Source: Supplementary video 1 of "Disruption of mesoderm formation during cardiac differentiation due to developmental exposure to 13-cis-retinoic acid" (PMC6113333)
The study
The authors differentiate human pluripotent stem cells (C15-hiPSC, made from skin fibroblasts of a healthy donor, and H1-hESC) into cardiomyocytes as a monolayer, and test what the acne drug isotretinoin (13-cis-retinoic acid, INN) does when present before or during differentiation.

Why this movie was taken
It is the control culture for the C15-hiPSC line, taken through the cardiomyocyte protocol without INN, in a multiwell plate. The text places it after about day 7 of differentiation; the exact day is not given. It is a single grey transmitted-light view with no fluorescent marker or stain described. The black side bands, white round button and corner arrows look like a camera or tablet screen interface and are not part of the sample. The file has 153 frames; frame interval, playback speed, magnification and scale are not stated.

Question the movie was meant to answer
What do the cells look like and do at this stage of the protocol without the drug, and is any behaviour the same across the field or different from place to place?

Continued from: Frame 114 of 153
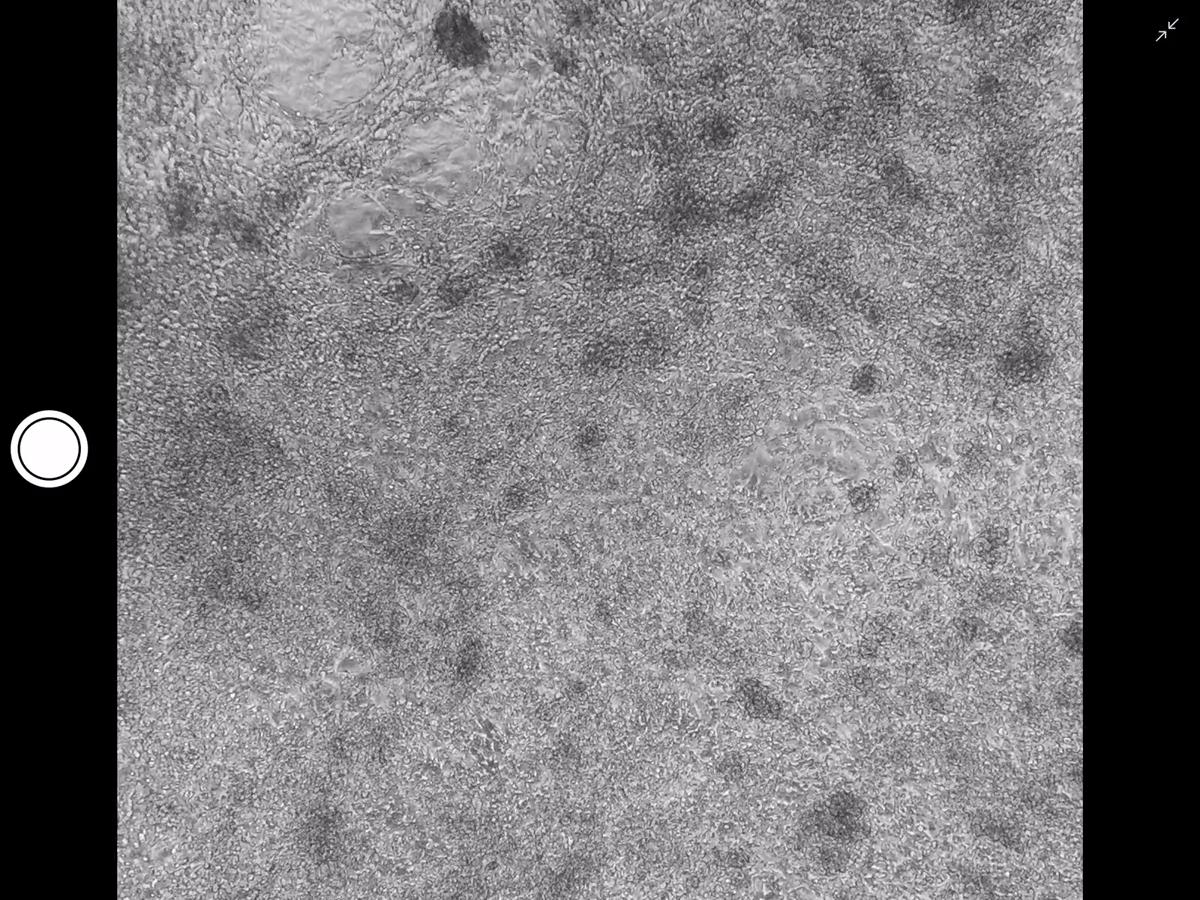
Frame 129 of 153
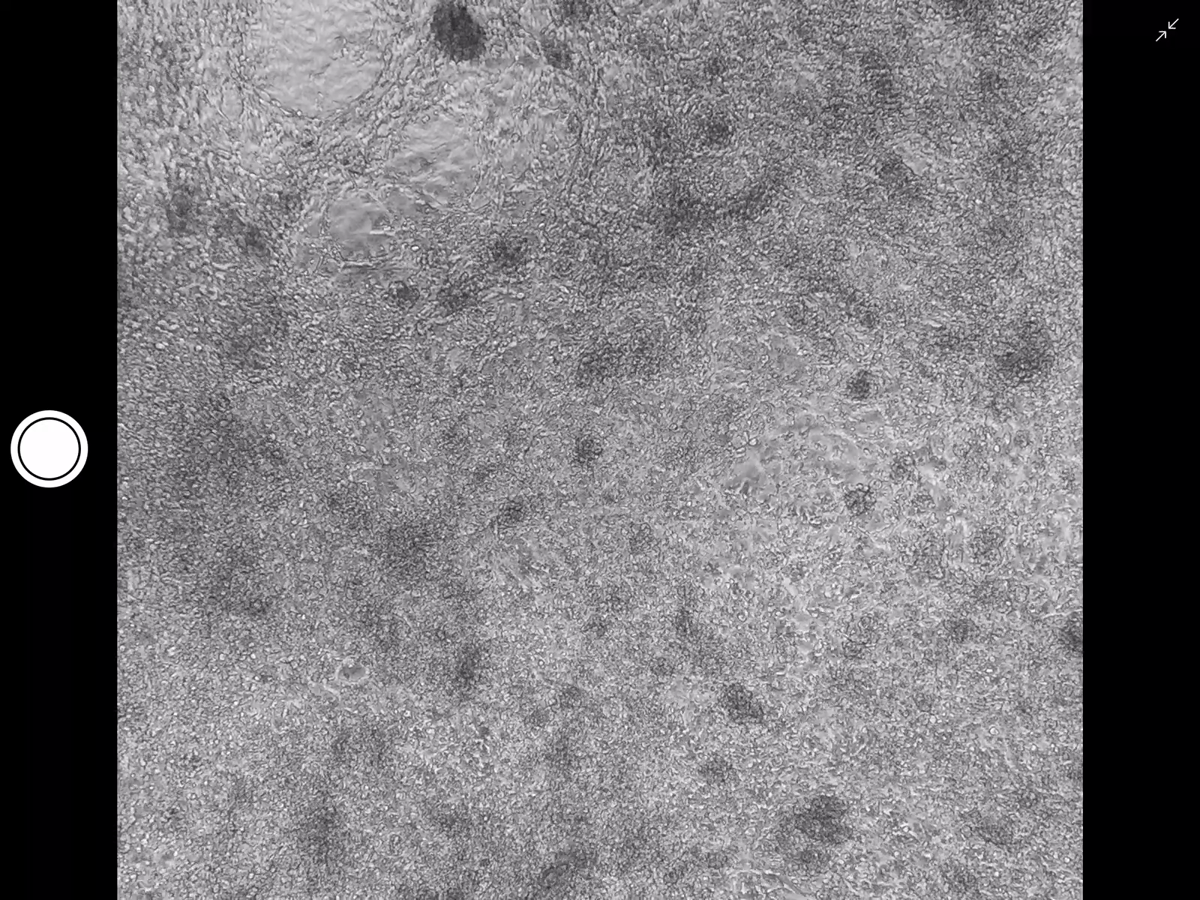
The sheet rests briefly, then a further contraction enters from the far edge, so the trigger has now kept its rhythm over three full cycles. From frame 114 to about 118 the large clump finishes recoiling and the rest of the sheet is nearly still.

From about frame 119 cells at the far edge shorten and draw the tissue ahead toward them. The band reaches the central clumps by about frame 127 and is still passing through at frame 129. Far-edge and central clumps are first stretched apart by about 3% and then close to about 4% shorter than rest, probably through cardiomyocyte shortening. The strip toward the large clump lengthens by 3 to 4%, probably stretched passively. The dense flank contracts in this step too, its clumps moving inward about as far as in each earlier beat. Pocket-side cells have barely begun to shorten.

The onset again falls about 35 frames after the last. Repeated early action here suggests excitation enters this view at the far edge, though its source may lie outside.

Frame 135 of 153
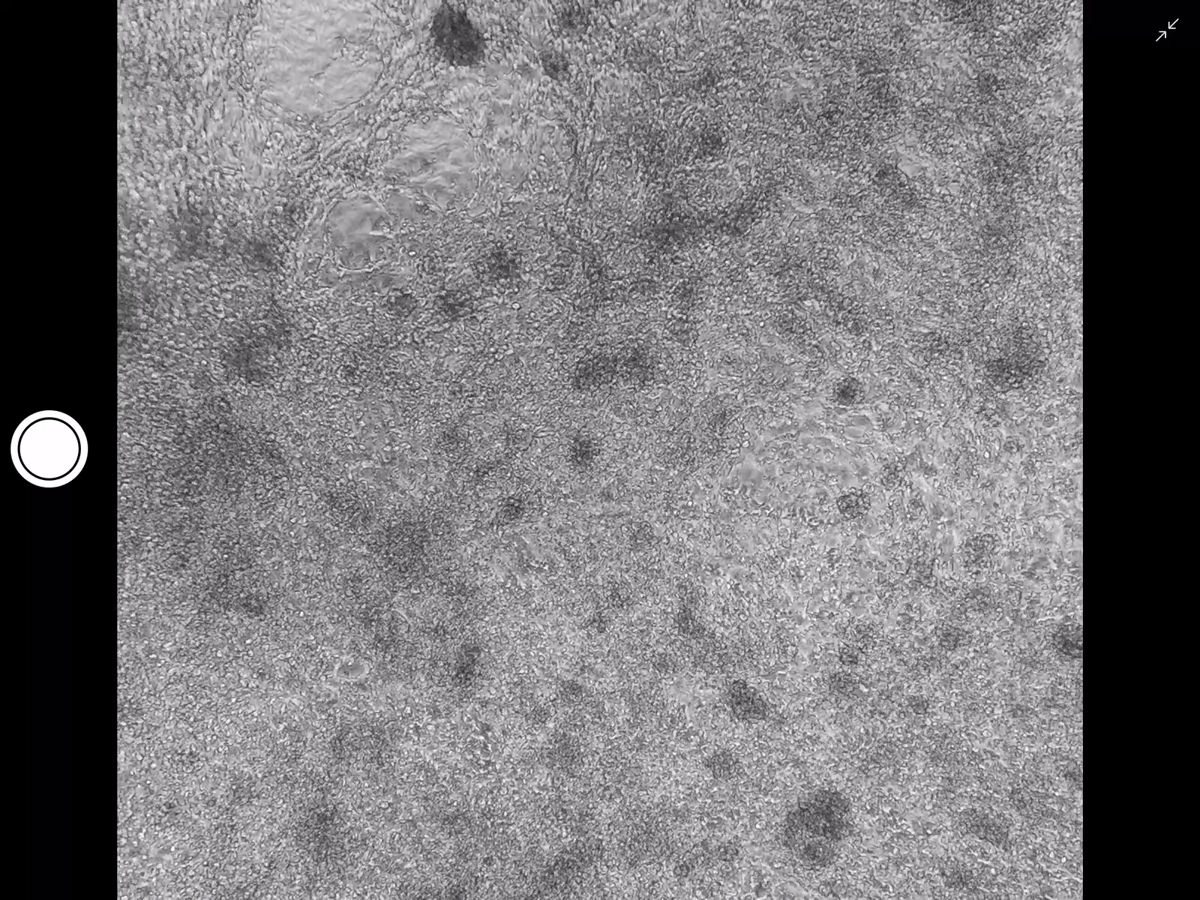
The contraction reaches the packed cells beside the flat pockets for a fourth time, so excitation is still being passed, or re-triggered, in the same order after three full cycles. From about frame 131 the clumps around the smaller pocket travel deeper into the sheet and close on each other by roughly 6%. Just inside them, looser tissue gathers into a compact dark patch, again suggesting active cardiomyocyte shortening.

The large clump advances less than half as far as the clumps facing it, so the strip between them lengthens by roughly 2%, probably under passive stretch. Cells at the looser inner patch are drawn toward the centre, and the tissue between them and the dense clump beyond lengthens by about 2%, so that clump, still ahead of the band, is yielding to the pull.

Behind the band the dense flank and the centre are already drifting back. The thin side shortens once per beat, as the far edge and centre do, which needs only one impulse travelling across the sheet. The pocket-side cells themselves show no recoil yet.

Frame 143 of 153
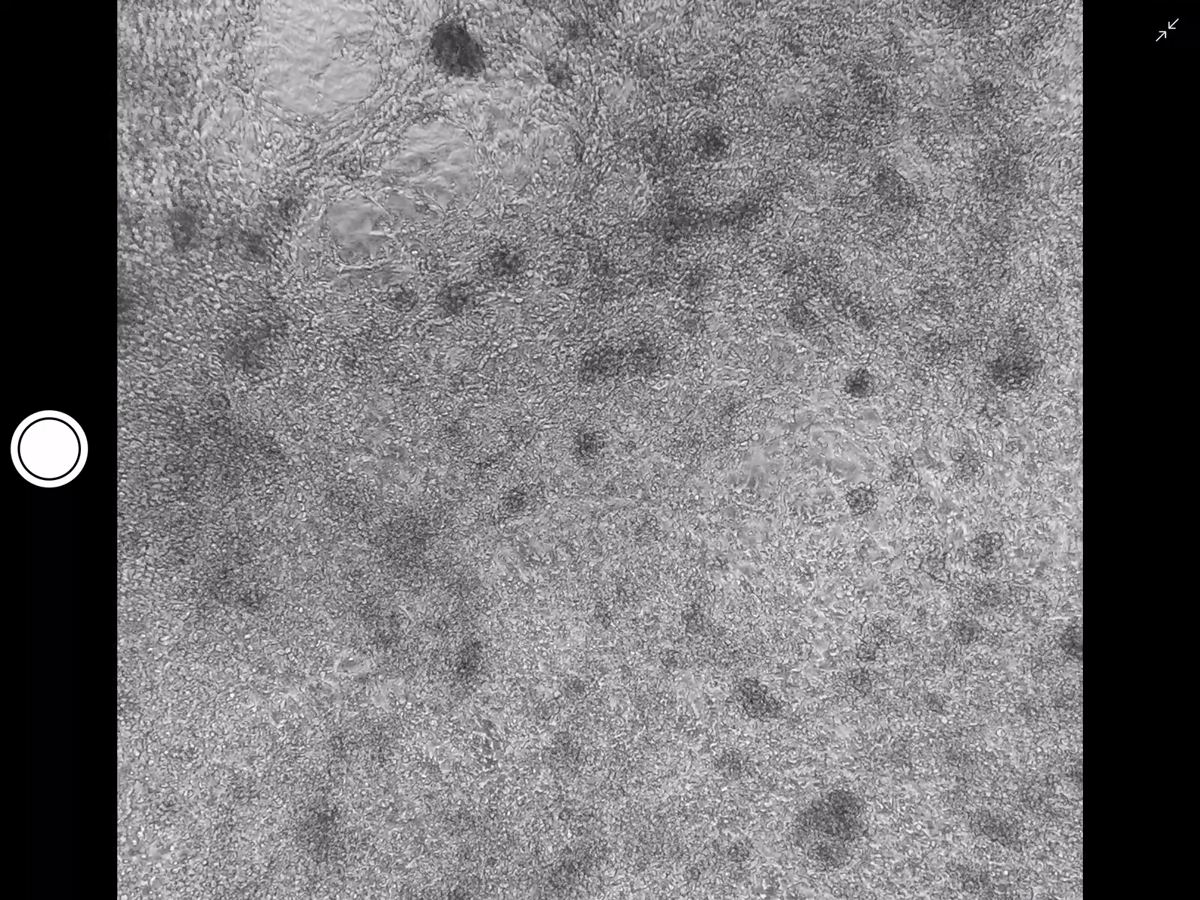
The contraction passes from the thin side to its last regions once more, and cardiomyocytes still repeat the sequence without visible weakening. From about frame 136 the facing clumps recoil toward the large clump as it moves into the sheet, closing that strip by about 6%, much of which is release of earlier stretch. Cells beside the looser inner patch move outward as the dense clump beyond darkens and compacts, so the tissue between them shortens by about 9%, again suggesting active contraction. The pocket-flanking clumps spread by about 4%, so the thin side is relaxing as its neighbours shorten. The far edge, centre and dense flank are relaxing as well.

The sequence has kept its roughly 35-frame cycle, and each region has shortened by almost the same amount on every complete beat. A single impulse crossing the sheet by one route is enough to explain this. The steady size also argues against contraction failing on alternate beats.

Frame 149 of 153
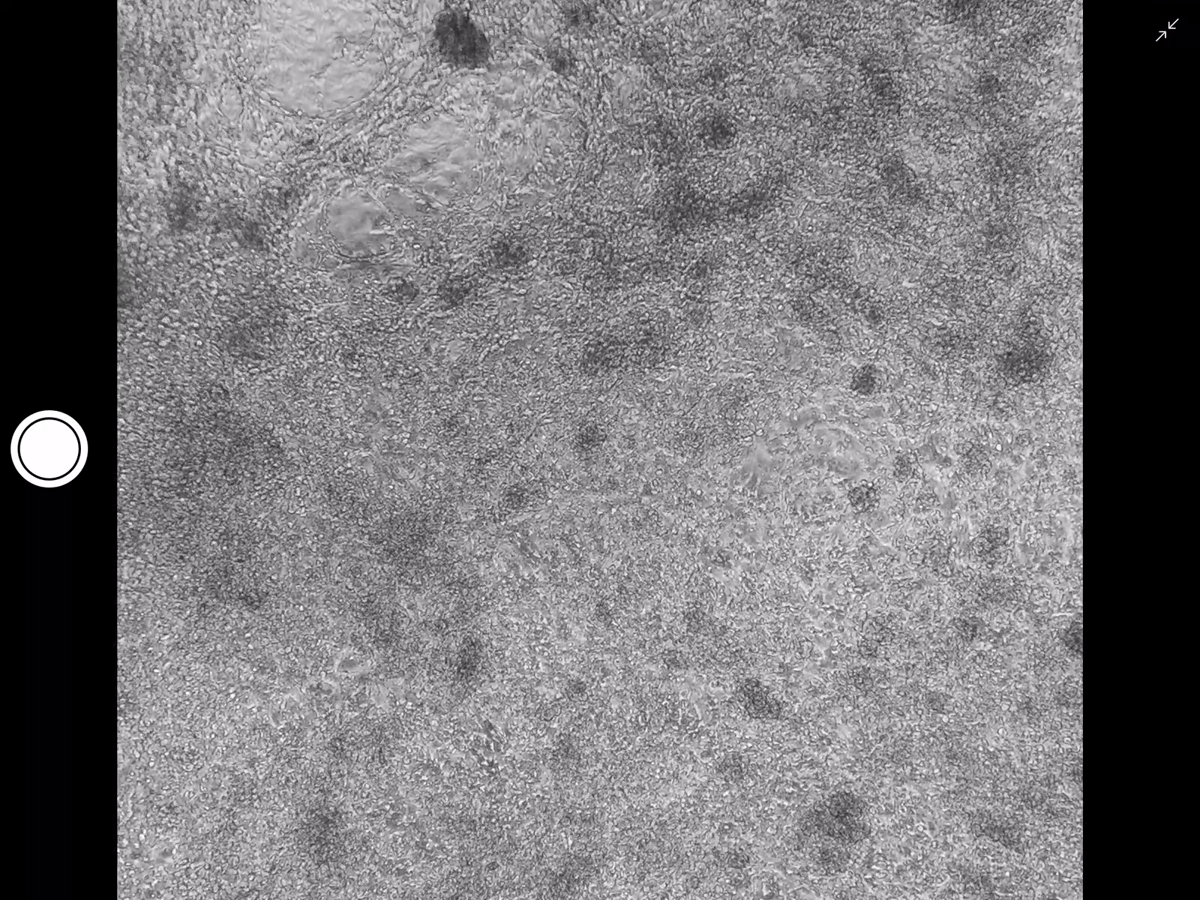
The sheet moves from shortening into recoil on the schedule seen near frames 45, 80 and 114, so the relaxation order has held through every cycle recorded. Cells at the looser inner patch stop by about frame 146, while the dense clump beyond it moves outward until about frame 148 and loosens. The tissue between them lengthens by 3 to 4%, probably as cardiomyocytes there lower their calcium and release tension.

The large, facing and central clumps travel outward together, and the strip beside the large clump stays within about 1% of its resting length. Tissue from the dense ridge to the patch lengthens by about 2 to 3%, as does that around the smaller pocket.

Without isotretinoin, this control therefore beats regularly but not simultaneously: shortening starts at the far edge, crosses nearly all the packed sheet, the dense flank included, and ends in the opposite corner. The smooth flat areas show no contraction. Whether they hold flat non-cardiac cells or little more than bare substrate needs marker data.

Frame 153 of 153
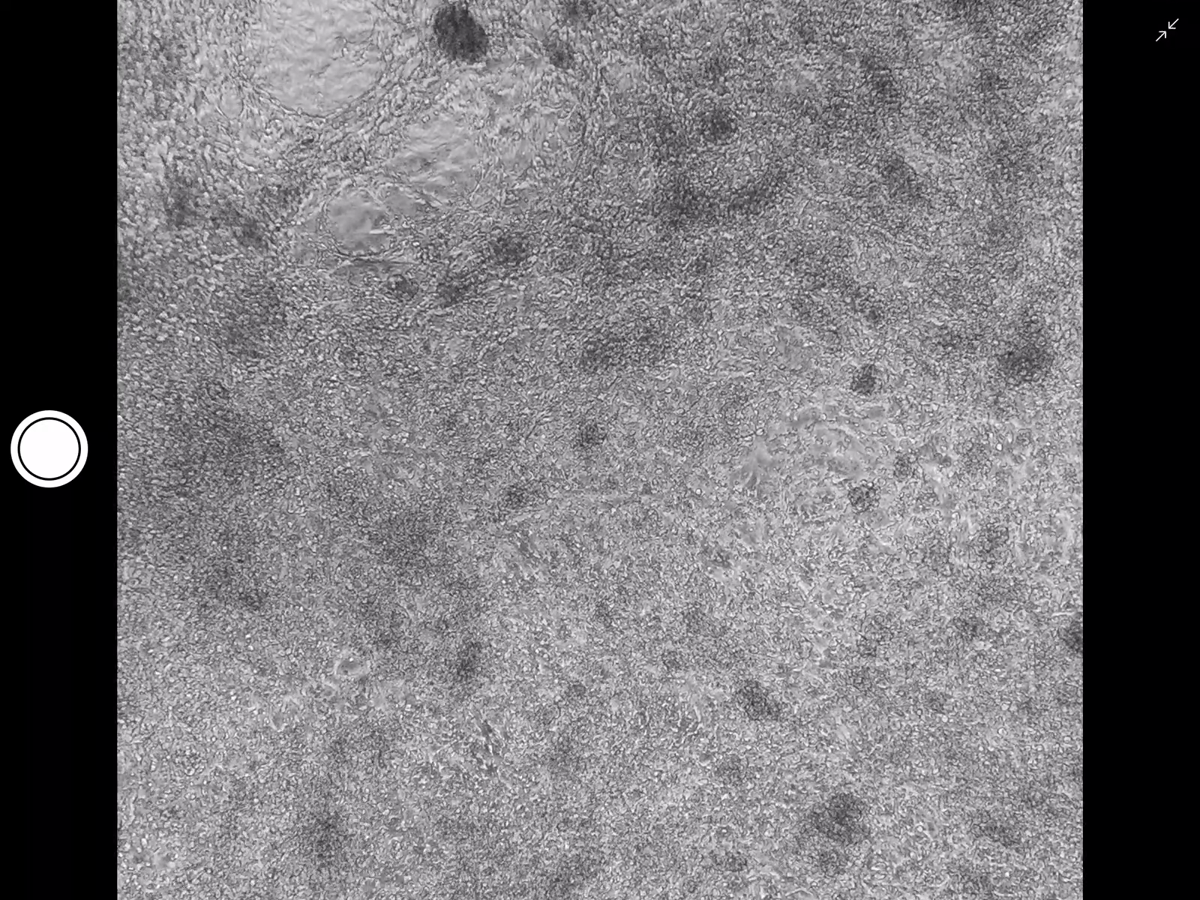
The sheet finishes recoiling and settles toward rest, the same pause seen after frames 45, 80 and 114, so the recording ends between beats. The large clump, last to have been pulled in, makes the final outward movement and is back near its resting place. The strip beside it stays within 1% of its resting length. The looser inner patch, the dense clump beyond it, the centre and the dense flank are almost still, and tissue at the far edge is still settling. Cardiomyocytes here have probably lowered their calcium and are waiting for the next excitation. At the established interval the far edge would begin shortening again at about frame 154, just after the movie ends, so the stillness does not suggest that beating has stopped.

The control culture thus shows repeated beating over more than four cycles, each a contraction that sweeps across the sheet in the same direction. Without a known frame interval or scale, the beat rate and conduction speed cannot be calculated, and motion alone leaves the trigger's location and nature open.

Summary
This drug-free sheet behaves as coupled cardiomyocytes, beating once about every 35 frames, and each beat is one contraction that sweeps across the sheet. In cardiomyocytes generally, excitation releases calcium, myosin shortens the cell, and calcium removal lets it relax; junctions pass on force and, through gap junctions, current.

The movie opens in the tail of a beat. Further beats start at the far edge, opposite the thin area, near frames 15, 49, 84 and 119. A curved band of shortening then passes the lower dense flank and centre about 6 to 10 frames later, and the packed cells beside the flat pockets about 10 to 12 frames after the far edge. It ends beside the large clump and in the corner beyond the looser inner patch, near frames 39–42, 74–76, 107–109 and 142–145. Tissue ahead of the band is stretched before it shortens, and tissue behind it relaxes in the same order. Most packed regions shrank by 6–12% in area, by nearly the same amount each time, while the flat pockets stayed still. The movie ends at rest, just before the next beat is due.

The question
The movie answers this clearly for behaviour and only partly for cell identity. Without isotretinoin, the cells form a dense, nearly confluent, uneven sheet that contracts and recoils repeatedly, as beating cardiomyocytes would. The rhythm is the same across the packed sheet, with one shortening per cycle everywhere it could be followed. What differs from place to place is the timing, which shifts steadily from far edge to opposite corner by about 22–24 frames (roughly two-thirds of a cycle), and the amount, from about 12% of area beside the pockets to about 3% beside the large clump. The dense flank moves less far than the pocket side but does contract. Without markers, identity is unproven. Without a frame interval, beat rate is unknown, and this single view cannot show any drug effect.

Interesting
First, the contraction takes about two-thirds of the cycle to cross the view, always in the same direction. I am confident of the travelling band and its order, not of its source. A pacemaker beyond the far edge, or re-entry along a path outside the view, could supply it; nothing circles within the view. Mechanical order need not match electrical order: in other human iPSC-cardiomyocyte sheets, contraction began at several sites although excitation spread in one direction (PMC7511828). Voltage or calcium mapping over a wider field, with pacing and a gap-junction blocker, would test this.

Second, cells ahead of the band are stretched by several percent before they shorten. This is clearly seen; whether stretch helps trigger or strengthen their contraction is a guess. Calcium or voltage imaging with blebbistatin, which stops contraction while largely sparing electrical activity (PMC10487143), would show whether the wave survives without pulling.

Third, the flat pockets stay still while packed cells around them shorten most. They may hold flat non-cardiac cells or bare substrate, and their free margins may let neighbours shorten further. The stillness is clear; the reason is a guess. Troponin T and connexin 43 staining of the same field would test it.

